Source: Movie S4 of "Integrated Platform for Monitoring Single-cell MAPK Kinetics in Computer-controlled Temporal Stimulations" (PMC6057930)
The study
The authors combine a genetically encoded FRET biosensor for ERK with a pump-controlled microfluidic chamber, so that the medium around living cells can be switched during filming, and measure ERK activity cell by cell.

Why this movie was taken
It records basal-level ERK activity at fine time resolution. The cells are HEK293 β5 stably expressing EKAR2G1, which reports ERK activity in the cytosol, kept in low-serum medium (0.2% FBS) at 37 °C. Each frame is a pseudocoloured ratio image (FRET channel divided by donor channel; a higher ratio means more ERK activity). No colour key is printed; warm colours normally mean a higher ratio. Single panel, 20x air objective, one frame every 30 s; the printed clock runs from 00:00 to 02:21, apparently hours:minutes. Scale bar 20 µm. In the related experiment the MEK inhibitor U0126 (10 µM) was flowed in and later washed out; the caption does not say whether this clip includes that, and no label marks it.

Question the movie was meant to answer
How does ERK activity in individual cells behave over time without added growth factor, and, if the medium was switched, does it change?

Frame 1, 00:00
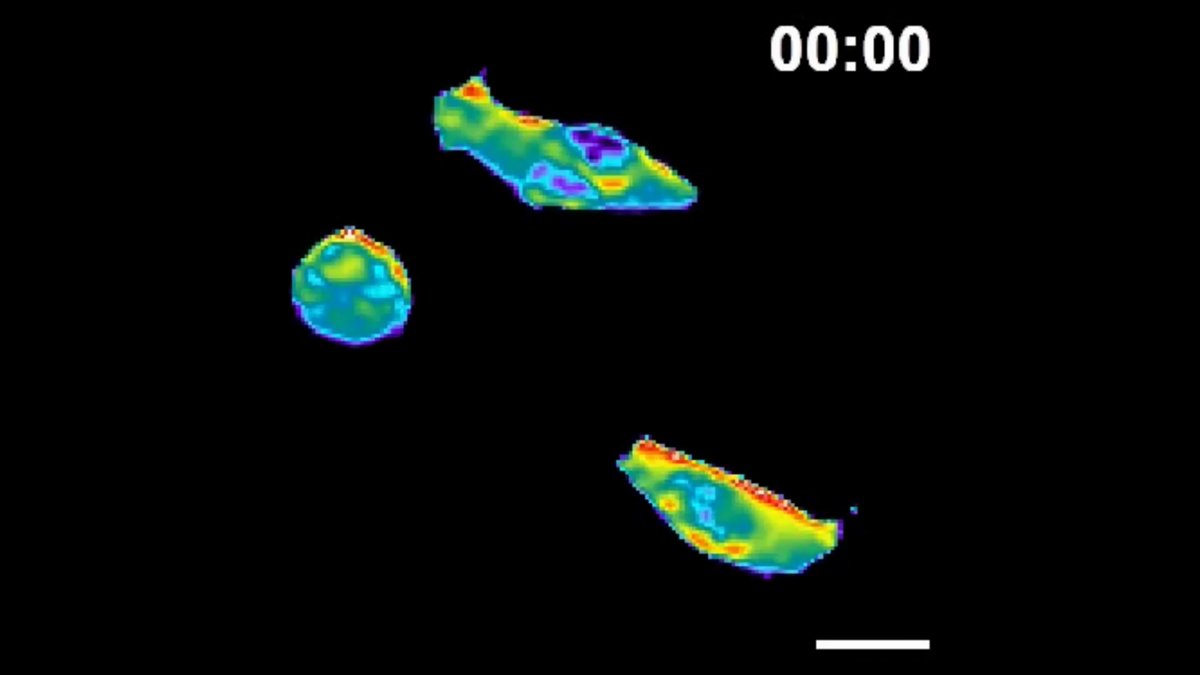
These HEK293 cells carry EKAR2G1, a cytosolic FRET sensor that reports the balance between ERK and the phosphatases opposing it. Growth-factor receptors normally activate ERK through Ras, Raf and MEK. Active ERK phosphorylates the sensor's substrate peptide, which then binds the sensor's own phospho-binding domain, changing its shape and raising FRET; phosphatases reverse this, so the ratio can fall as well as rise. With only 0.2% serum, little external drive remains, and the movie asks whether each cell holds a steady basal level or fluctuates. If U0126 is flowed in, blocking MEK should reveal how much of the ratio depends on continuing ERK phosphorylation.

At the start, two elongated, spread bodies and one rounded cell mostly show intermediate ratios, compatible with modest basal activity, although one frame cannot give a zero level. The elongated body nearest the round cell contains two oval low-ratio areas, probably nuclei, where a cytosolic sensor is scarce and its ratio unreliable; it could be two adjoining cells or one binucleate cell. The round cell may be mitotic or weakly attached. High ratios line the same-facing edge of all three bodies, so slight channel misalignment is likelier than local ERK activation.

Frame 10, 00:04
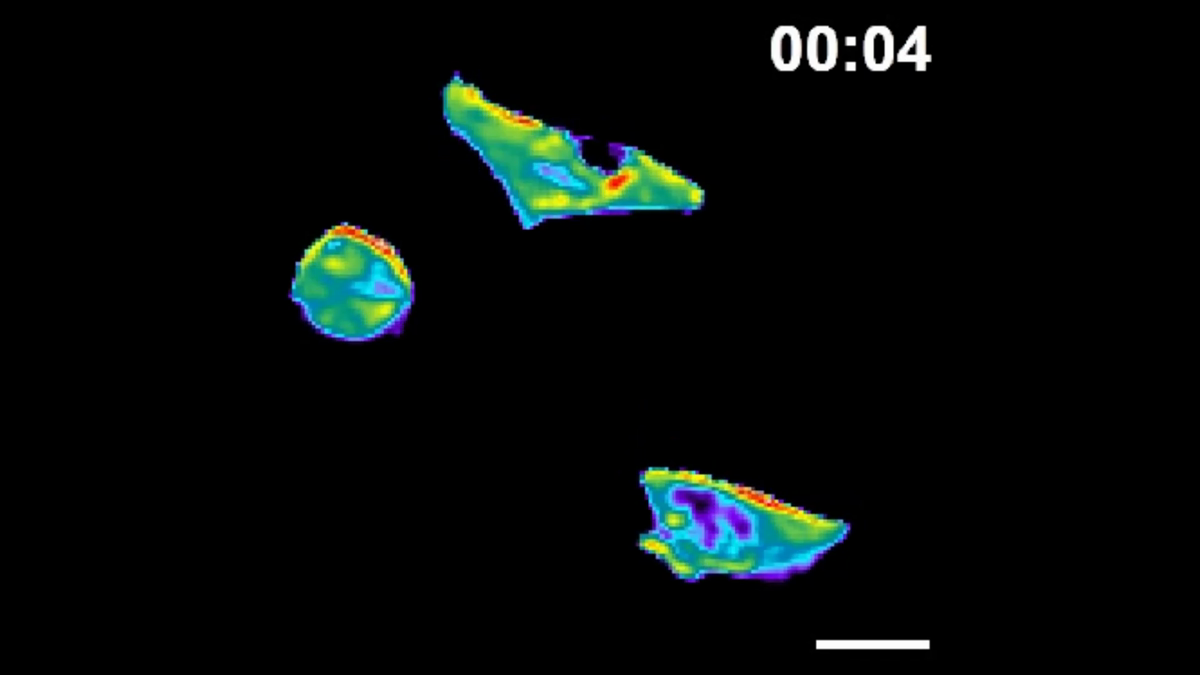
Over these four minutes the cells' ratios diverge instead of shifting together. The lower spread cell keeps a fairly high cytosolic ratio for the first two minutes, then drops to intermediate-low between about 00:02 and 00:03 and stays there. The upper body ends slightly higher after a small dip, and the round cell barely changes. MEK inhibition would be expected to lower all of them, so this pattern gives no sign of U0126.

The lower cell's drop could be a basal ERK fluctuation, with phosphatases briefly outpacing MEK. But the cell reshapes at the same time, drawing in its upper margin and forming a notch beside a lower-left lobe, so altered thickness or focus could also shift the ratio. Its probable nucleus falls furthest, where sensor is scarce. In the upper body, one presumed nucleus drops out of the image, supporting weak signal rather than low ERK activity there.

The upper body also pushes out a pointed corner while its far end narrows, probably through actin-driven protrusion and contraction.

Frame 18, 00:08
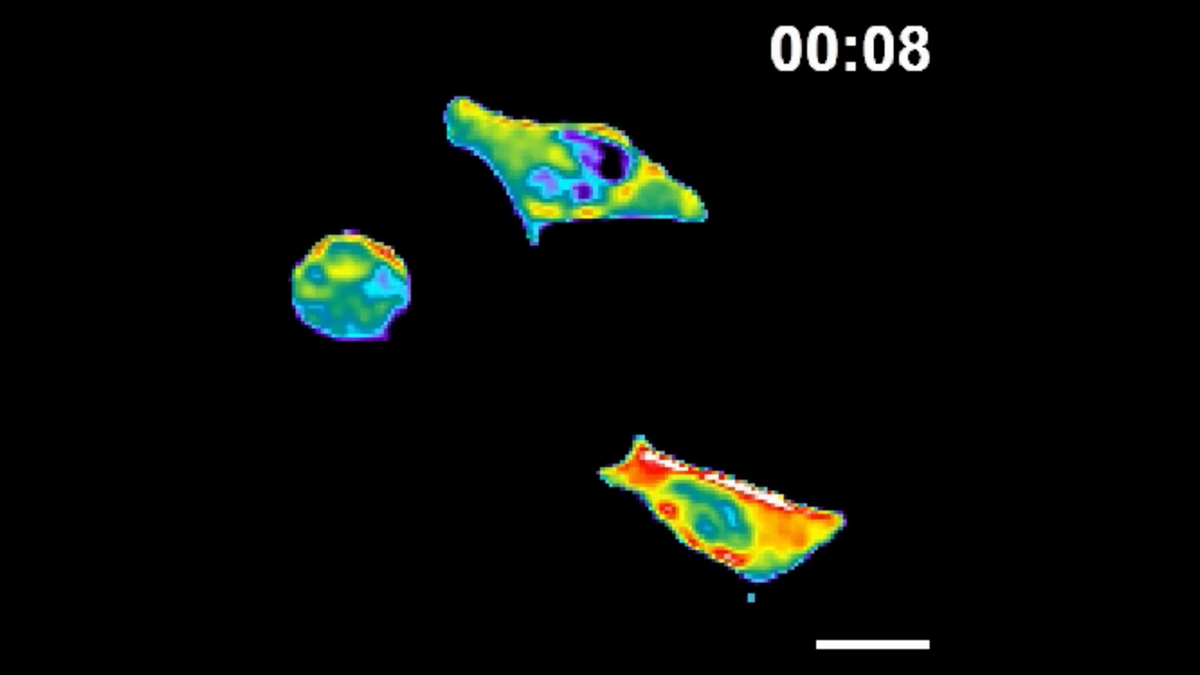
The lower cell probably enters a basal ERK pulse: MEK-driven phosphorylation of the sensor now outpaces phosphatases throughout its cytosol. Its ratio stays fairly low until about 00:05, starts to lift by 00:06, then climbs steeply through 00:08. The broad interior rise is better evidence than the bright edge, which was already suspect. The nuclear area rises too, perhaps through cytosol above and below it.

The upper body and round cell show no matching rise, so a shared medium change is an unlikely cause; a burst of Ras–Raf–MEK activity within this cell fits better. In other epithelial cells, such sporadic ERK pulses occur without added growth factor.

The responding cell also absorbs its lower-left lobe, then extends a forked protrusion as the ratio jumps. ERK can promote actin-driven protrusion, but the timing does not show which leads, and changed thickness could contribute.

In the upper body, a rim of cytosol again encloses the missing area, supporting a dim nucleus.

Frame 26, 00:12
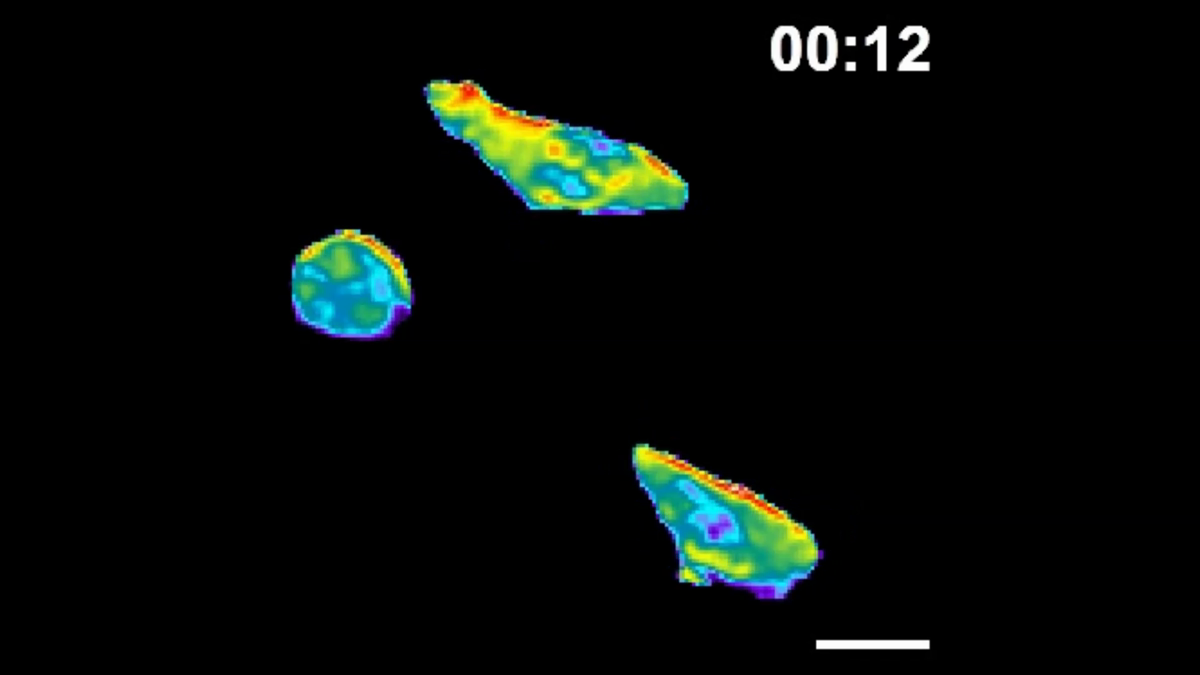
The lower cell's ERK pulse ends only after about five minutes, when phosphatases probably outpace MEK again, so the sensor loses its phosphate and FRET falls. Its cytosolic ratio stays close to its 00:08 peak through 00:10, falls at 00:11 and reaches intermediate-low by 00:12. In human keratinocytes, ERK pulses average about 15 minutes (PMC7395546), so this one is short.

Meanwhile the upper body probably starts its own pulse: its cytosolic ratio climbs within about a minute around 00:09 and stays high through 00:12. Just after 00:08, though, the interior patterns of all three cells change together for one frame, pointing to a focus shift that could sharpen the upper body's step; the raised level afterwards is better evidence. The round cell settles slightly lower. These opposite trends still argue against a shared MEK block.

The falling cell also loses both prongs of its forked protrusion, narrows at that end and pushes out small lobes along its opposite margin, consistent with lower ERK activity weakening protrusive support, though coincidence is equally possible. The upper body withdraws its lower spike, and its missing area fills in quickly, again indicating borderline sensor signal.

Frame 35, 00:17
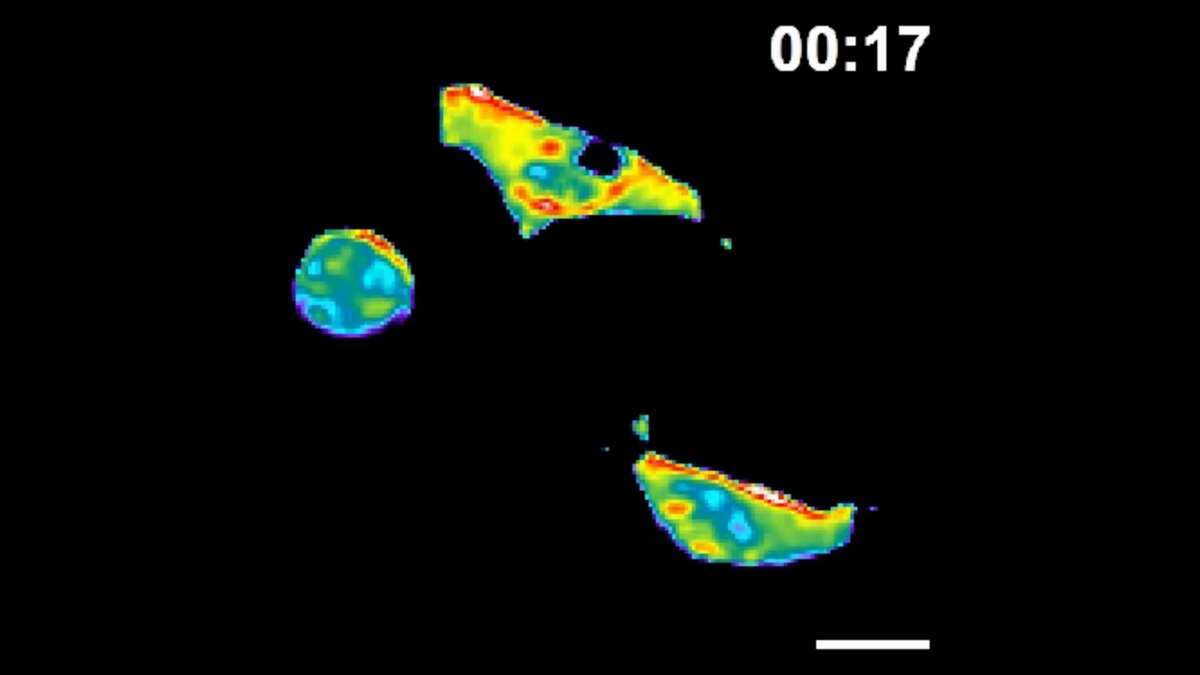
The upper body probably undergoes a second basal ERK rise: after a dip at 00:14, its cytosolic ratio climbs over about two minutes to a peak near 00:16 and is still high at 00:17, across both ends and around the nuclei, a pace that fits MEK gradually outrunning phosphatases. The lower cell instead falls further, staying low through 00:16, then jumps within about a minute to an intermediate-high ratio. This could be a second ERK pulse, some nine minutes after the first, but its abruptness makes it less certain: detached specks, perhaps tips of thin processes, appear beside both spread cells at the same moment, suggesting focus or detection also changed.

The round cell stays nearly flat, so ERK activity still looks cell-specific, and nothing suggests MEK inhibition.

As the lower cell's ratio jumps, it loses its small lower lobes and extends an upturned tip. The upper body regains a lower spike, with inward-curved margins beside it, probably actomyosin tension between adhesions. Its signal-poor area now persists for two minutes, compatible with a dim nucleus, though a vacuole is possible.

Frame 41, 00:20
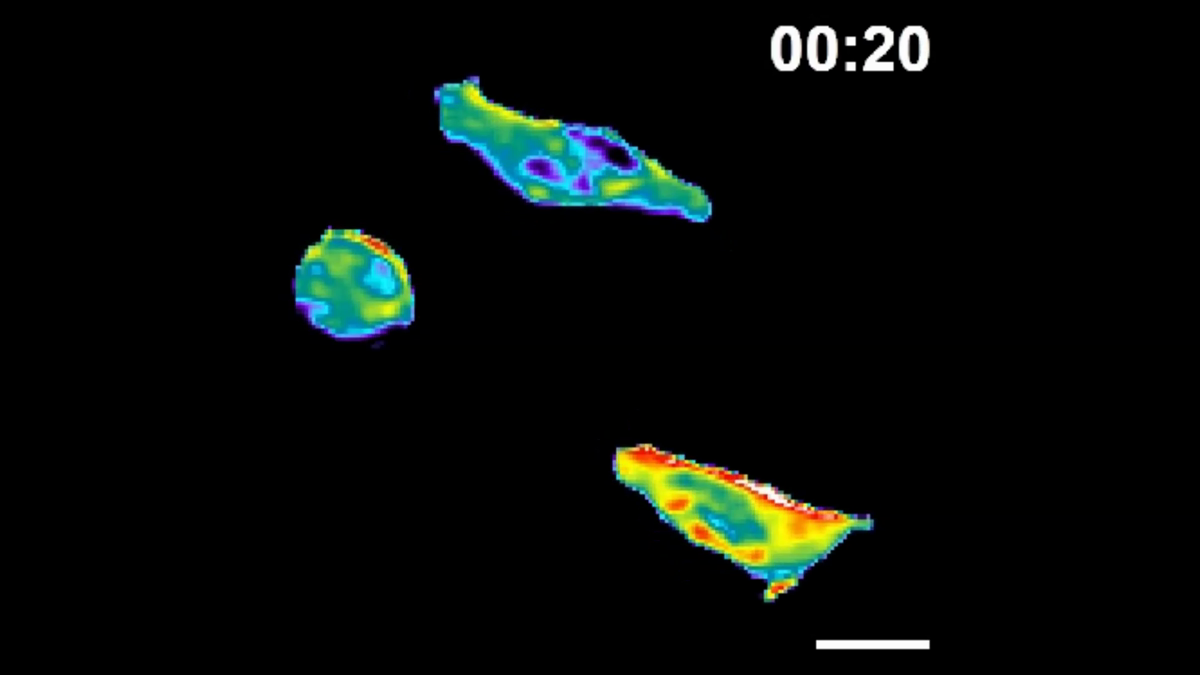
The two spread cells now move in opposite directions. In the lower cell, MEK probably keeps outpacing phosphatases: its cytosolic ratio climbs gradually from 00:17 to about 00:19 and then stays high, with the perinuclear area rising less. This sustained increase makes a second basal ERK pulse more convincing than the abrupt start suggested. The upper body's rise instead ends, its ratio falling at both ends between about 00:18 and 00:20, as if phosphatases regained the advantage. The round cell changes little, perhaps rising slightly, so a shared MEK block remains unlikely.

The lower cell's nearby speck joins it as a narrow spike, confirming a thin process; this and a blunt lobe merge by 00:20. Its opposite end tapers, and a small process appears along its lower margin, consistent with active actin remodelling. The upper body loses its lower spike and narrows. Protrusion again accompanies a high ratio and retraction a falling one, which could reflect ERK-supported protrusion, although changing thickness could also affect the ratio.

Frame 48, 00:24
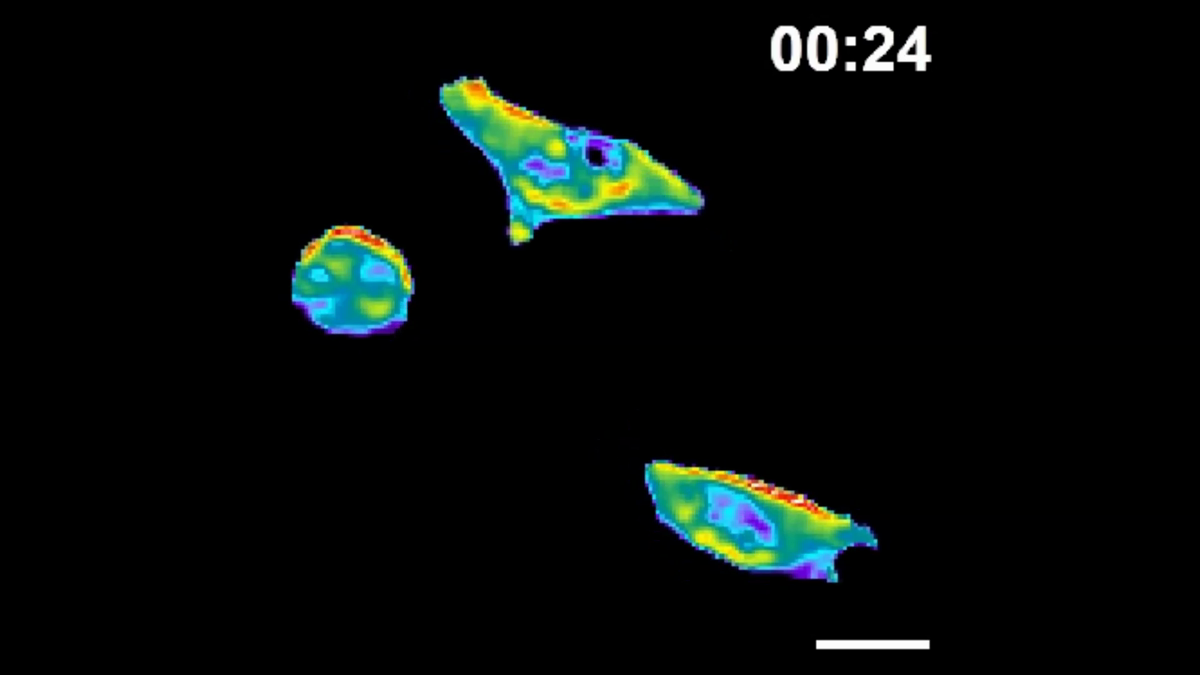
The lower cell's second ERK pulse winds down, probably because phosphatases again outpace MEK. Its cytosolic ratio holds high until about 00:21, starts down by 00:22, then drifts to intermediate by 00:24. High for roughly five minutes, this pulse lasts about as long as the first and reaches a similar height, as if the cell produces a stereotyped burst. The probable nucleus falls further, where the sensor is least reliable.

The upper body does the opposite: its ratio stays low until about 00:23, then rises at both ends and around the nuclei by 00:24. This could be a new basal pulse, but a lower spike reappears at the same time and the signal-poor area shrinks, so altered thickness or focus may contribute. The round cell stays nearly flat, so nothing suggests a shared MEK block.

The upper body's margins curve inward beside the spike, suggesting tension on a renewed adhesion. The lower cell withdraws its tapered end and lower process, yet forms a forked opposite end as its ratio falls. That weakens the earlier link between protrusion and high ERK activity.

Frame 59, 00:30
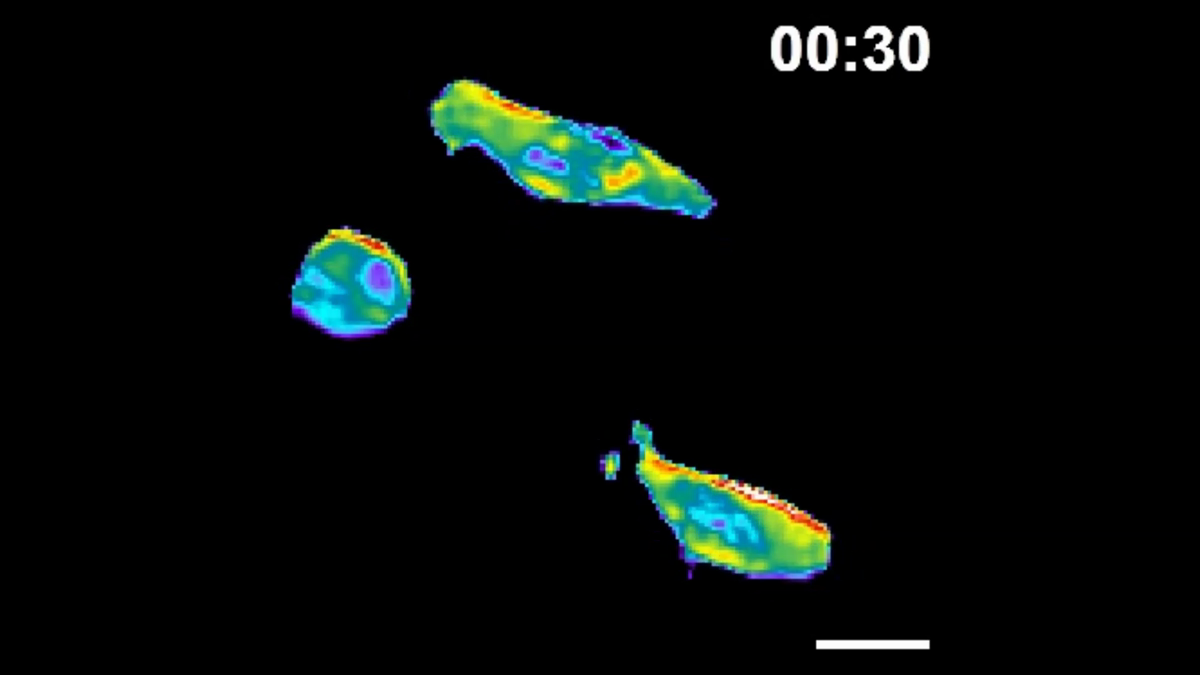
Both spread cells dip, then rise again, as MEK probably regains ground against phosphatases. The upper body falls until about 00:26, so its rise at 00:24 was only brief. It then brightens within about a minute, most strongly at its blunt end, and eases by 00:30. The lower cell climbs more slowly after 00:26, mainly in cytosol near its formerly forked end, perhaps starting a modest third basal pulse. A speck beside the upper body appears around this shared upturn, so focus could contribute. The round cell instead slips slightly lower, and nothing suggests a shared MEK block.

The lower cell fills in its fork and draws that end back while extending a thin process from the opposite end, a possible shift in protrusive polarity. A nearby speck is probably another process tip. The upper body releases its lower spike by 00:26 and lengthens, consistent with lost adhesion there. Its missing area refills, further favouring weak sensor signal over a stable vacuole.

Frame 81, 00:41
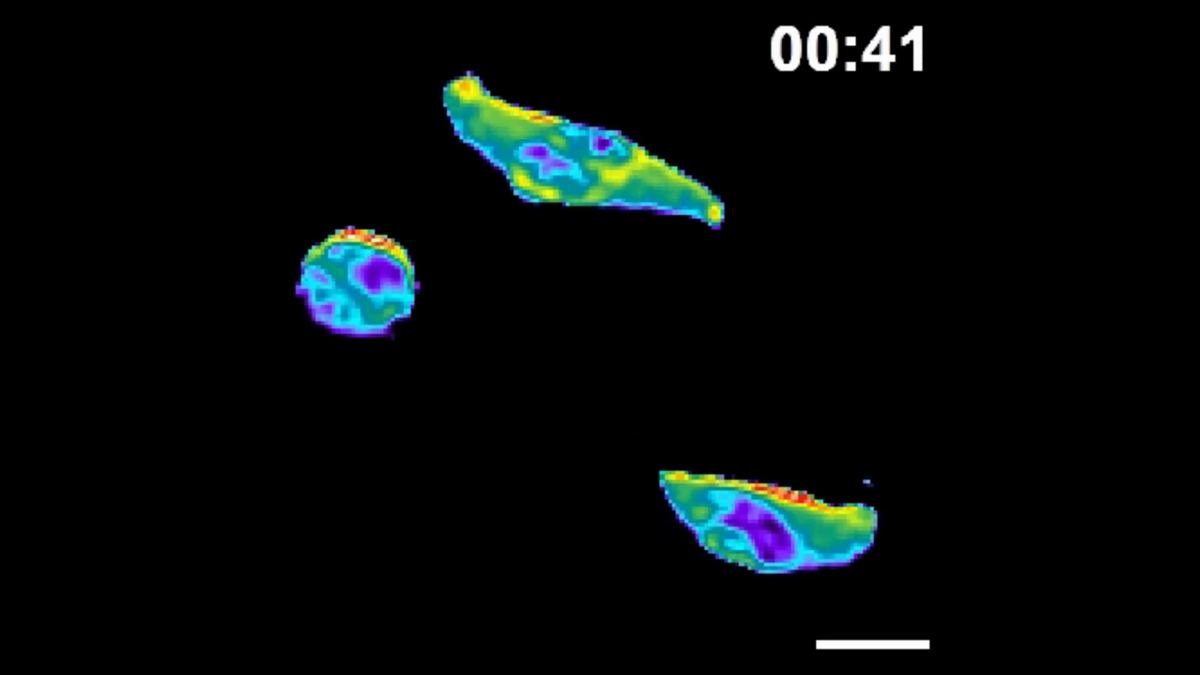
The three cells again follow separate courses, so the balance between MEK and phosphatases is probably set cell by cell. The lower cell's modest third ERK pulse ends: its cytosolic ratio stays high through 00:31, falls clearly by 00:33 and is low at 00:35; a partial recovery at 00:37–00:39 then fades. The upper body instead pulses, climbing after 00:37 to a peak near 00:39 and easing by 00:41. The round cell, which recovers to its starting level by 00:36, declines steadily over the next five minutes. That is too gradual for a one-frame focus slip, so weakening upstream drive or sensor bleaching is likelier. With the upper body rising meanwhile, nothing suggests a shared MEK block.

The lower cell's thin process and nearby speck fill into a broad lobe by 00:31. That end then withdraws about 9 µm by 00:41, while the opposite, formerly forked end advances about 6 µm. The polarity switch I suggested at 00:30 therefore did not last. This advance as the ratio falls further weakens a simple link between protrusion and high ERK activity.

The upper body forms a lower spike at 00:33 and loses it by 00:37, consistent with another short-lived adhesion, while its blunt end narrows.

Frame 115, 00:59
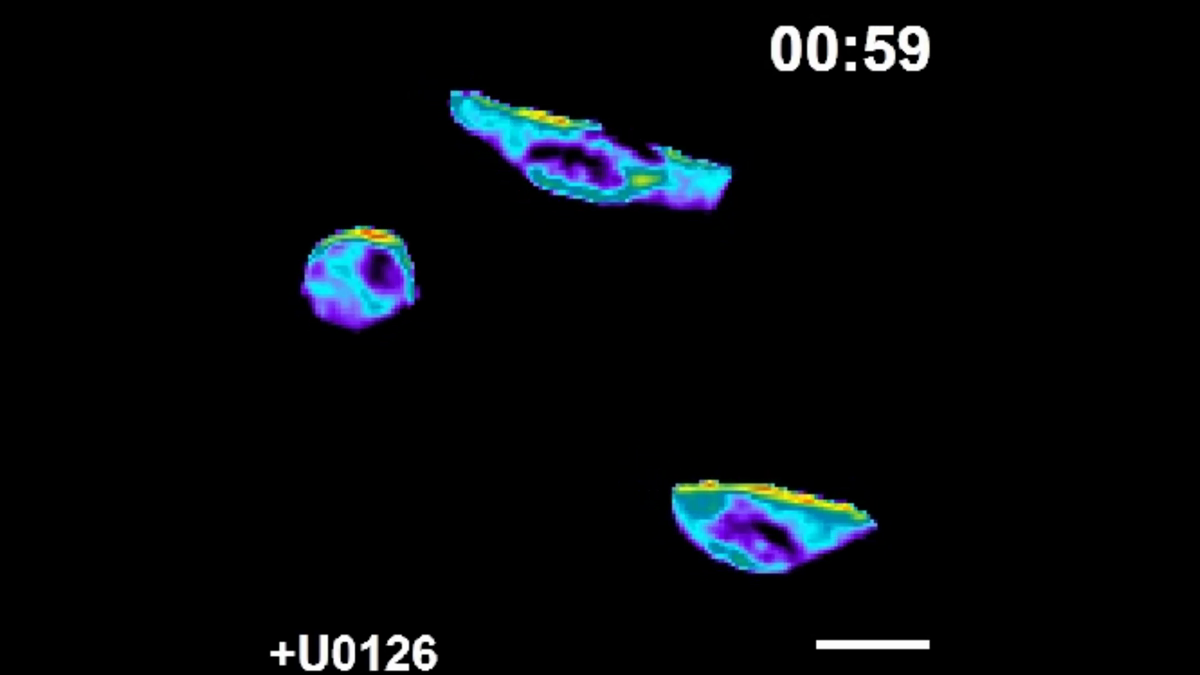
MEK inhibition now probably shifts the balance toward the phosphatases: U0126 blocks new ERK activation, existing active ERK is dephosphorylated, and EKAR2G1 loses its phosphate. The printed +U0126 label comes on at 00:55, when cytosolic ratios are still intermediate and the upper body is even rising. All three cells turn down together at 00:57, and by 00:59 each is below any trough it reached earlier. That lag of about two minutes fits medium exchange, drug entry and sensor dephosphorylation, though persistence must confirm the block. Bright same-facing edges survive the wider fall, further favouring misalignment.

Before the drug, the lower cell fired another pulse, high across the cytosol from 00:43 to 00:46 but weaker than its first two, spent by 00:50 and partly recovered at 00:53. The upper body dipped at 00:44 as that pulse peaked, then rose at 00:47 and again at 00:55, so basal activity remained cell-specific. The round cell kept sinking until about 00:51. All three baselines have drifted down since 00:00, which could be waning serum-driven ERK activity or bleaching.

After the label appears, the lower cell loses its ragged lower-left processes and rounds that end. Reduced ERK support for protrusion is possible, but similar retractions occurred without inhibitor.

